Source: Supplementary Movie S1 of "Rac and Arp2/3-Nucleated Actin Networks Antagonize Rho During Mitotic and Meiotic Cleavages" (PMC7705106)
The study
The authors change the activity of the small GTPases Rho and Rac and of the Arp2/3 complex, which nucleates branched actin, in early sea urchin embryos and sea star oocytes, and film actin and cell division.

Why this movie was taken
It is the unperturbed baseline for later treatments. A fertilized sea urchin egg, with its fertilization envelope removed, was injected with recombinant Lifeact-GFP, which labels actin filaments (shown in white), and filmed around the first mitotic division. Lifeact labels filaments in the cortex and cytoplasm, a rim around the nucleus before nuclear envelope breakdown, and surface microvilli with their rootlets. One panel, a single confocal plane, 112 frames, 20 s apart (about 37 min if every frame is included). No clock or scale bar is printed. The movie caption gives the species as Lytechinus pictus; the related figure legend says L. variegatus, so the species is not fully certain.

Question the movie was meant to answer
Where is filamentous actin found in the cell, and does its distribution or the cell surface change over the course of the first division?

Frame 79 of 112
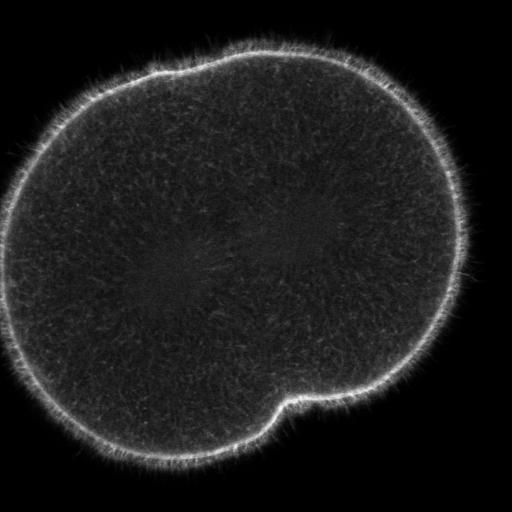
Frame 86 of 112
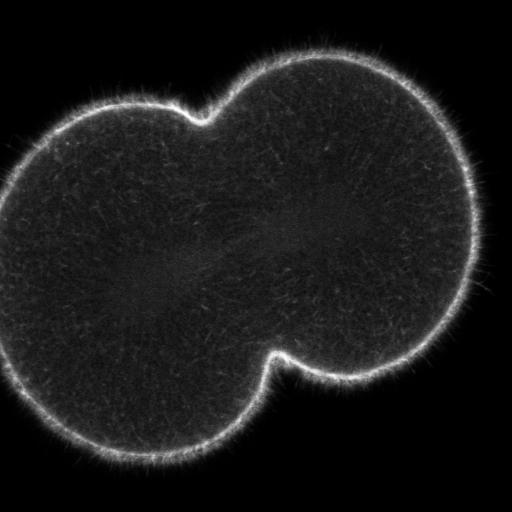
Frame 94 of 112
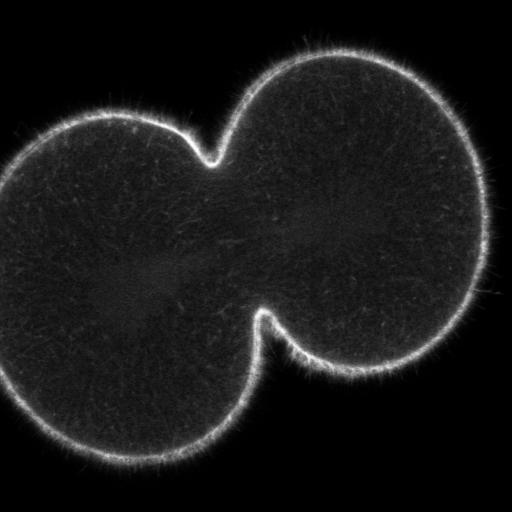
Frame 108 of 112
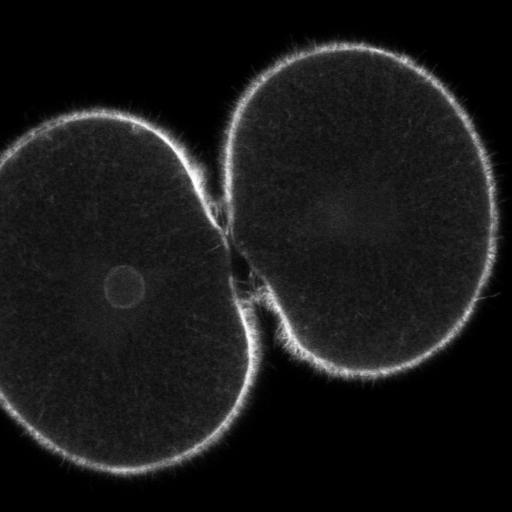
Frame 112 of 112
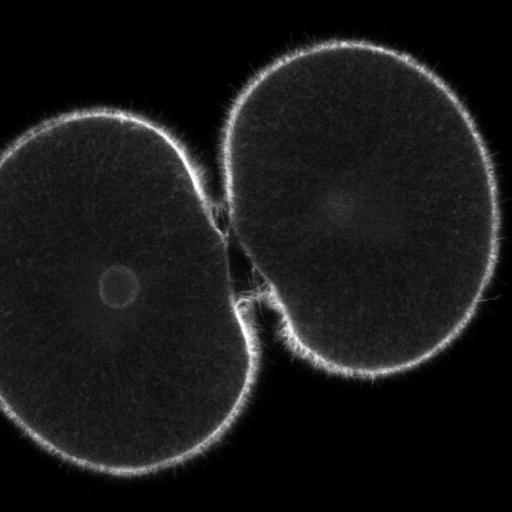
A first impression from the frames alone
The bare, actin-poor walls seem to be surface made only in the last step of closure. Seen: in frame 99 the leading furrow tip is bright and a small pocket already lies behind its first bridging strands. By frame 102 the remaining gap is crossed by a faint boundary rather than two bright advancing tips. In frames 105 to 112 the tangled strands sit close to where the leading tip was in frame 99, and the dark cleft with faint, nearly projection-free walls lies inward of them. The bare patch thus appears to match surface that did not exist in frame 99. Known: membrane is added late to sea urchin furrows. Inference: the last part of the partition may be newly inserted membrane lacking microvilli and a dense cortex, with the strands marking the edge of old surface. Loss of ring actin, stretching, or an off-centre ring sweeping through the plane remain possible.

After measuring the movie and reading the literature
Last-made furrow walls carry little actin
In all three filmed sea urchin eggs that finished dividing, the last stretch of wall between the daughters kept much less actin than the wall made earlier, but nothing in the movies tests whether that stretch is newly inserted membrane.

What cannot be answered comes first: these movies label actin in one plane, so they cannot say whether the bare wall is newly inserted membrane. No dye, exocytosis reporter or volume exists here, and the reader's own refutation test, loss from wall already present in frame 99, is partly met.

What is seen is a contrast between early-made and late-made furrow wall. I followed the brightness of each position after the furrow tip passed it. In all three cells that finished cleaving (the main cell, WT Rac and Q61L/F37A Rac), wall made early stays as bright as dense cortex, while wall made late ends much dimmer: in the main cell about 220 against 58-74 on the lower side, in WT Rac 169-183 against 56-65, in Q61L/F37A 171-194 against about 71-107. In the main movie most of the bare cleft lies where frames 99-100 show plain cytoplasm, so the reader's placement is largely right.

Several measurements cut against the simple story. In the main cell the late wall first carries actin close to outer-cortex level and fades over a few frames. A stretch of left wall present in frame 99 also dims, 149 to 77, while its partner brightens. The upper-middle late stretch remains fairly bright, 109-126. Some strands already lay behind the frame-99 tip and a pocket was there from about frame 97. Two time steps during closure look doubled or refocused, which exaggerates its suddenness.

The WT Rac cell is the clearest case: the dense edge stalls at frames 45-48 and a small, weakly bright tip carries on in the plane, trailing dim wall. That direct view exists in one of three cells. The remaining cells opened never completed a furrow, so they do not serve as controls.

I favour a ring that finishes closure beyond the limit of dense cortex, with its actin then lost (about 65% that the bare wall is mostly late-formed). Actin loss in place certainly competes, and stretching as the daughters round up may help.

The source paper shows the end state in Figures 1D, 2C and 6A, but I found no comment on it in the passages read or in the Discussion; it does report Arp3 leaving the equator. Late membrane addition in furrows was published in 2002; I could not open that paper. What remains new is a three-cell actin time course of a probably known step: worth a dye test, not a new principle.

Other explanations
R1 Actin loss in place after the ring passes. For: 136->58 in main lower-late, 90->57 in WT Rac, 125->71 in Q61L/F37A; pre-existing left wall 149->77. Against as sole cause: early-made wall keeps its actin, and WT Rac late wall never reaches cortex brightness. Contributor ~80%, sole ~22%. R2 Stretching as daughters round up. For: wall separation at rows 250-280 grows 15->30 px. Against: early wall just outside stays bright. Contributor ~40%, sole ~8%. R3 Plane or timing effect (off-centre ring, focus step). For: two discontinuities and a haze across the whole gap. Against: WT Rac closes smoothly and shows the same end state. Explains the abruptness ~75%, the bare wall itself ~5%. R4 Saturation, bleaching, display: rejected; outer cortex constant at 136-141.

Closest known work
Nearest opened: PMC10445802 (passages), Drosophila furrows; it states that cleavage-stage membrane comes from trafficking or microvillar flattening, citing Shuster and Burgess 2002 and Danilchik 2003 (localized exocytosis in cleaving Xenopus). Same: late or directed surface supply to furrows. Differs: no sea urchin actin boundary. Nearest by title: PMC122575 (Shuster and Burgess 2002, 'Targeted new membrane addition in the cleavage furrow is a late, separate event in cytokinesis'); I tried to open it and it is not in the open collection, so whether it shows a microvillus-free late wall is unknown to me; that it used sea urchin is memory. PMC7156592 (passages): Dictyostelium, unfolding versus exocytosis as surface sources. PMC11467475 (passages): sea urchin contractile ring structure; late walls not treated in the passages read. PMC7147113 (passages): cites blastocoel-spanning filopodia in Xenopus, perhaps akin to the strands. PMC7705106: the source. What is left as new: only the live actin time course of early-made against late-made furrow wall, in 3 cells.

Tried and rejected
Bleaching and saturation: rejected. Even frame spacing through closure: rejected. 'Late walls are faint from birth': rejected for main and Q61L/F37A; in WT Rac a weak bright tip (about 90) lasts 2 frames. 'All bare wall absent in frame 99': rejected. Body drift as cause of strand/tip coincidence: too small. WT Rac lower-tip trace after frame 54 jumps to the wall and was not used. Reading Shuster and Burgess 2002: not available. A reproducible stall position is not claimed: gaps differ (main 70-97 px, WT Rac 130-137, Q61L/F37A 48-70, at different panel scales). No micrometre values claimed.

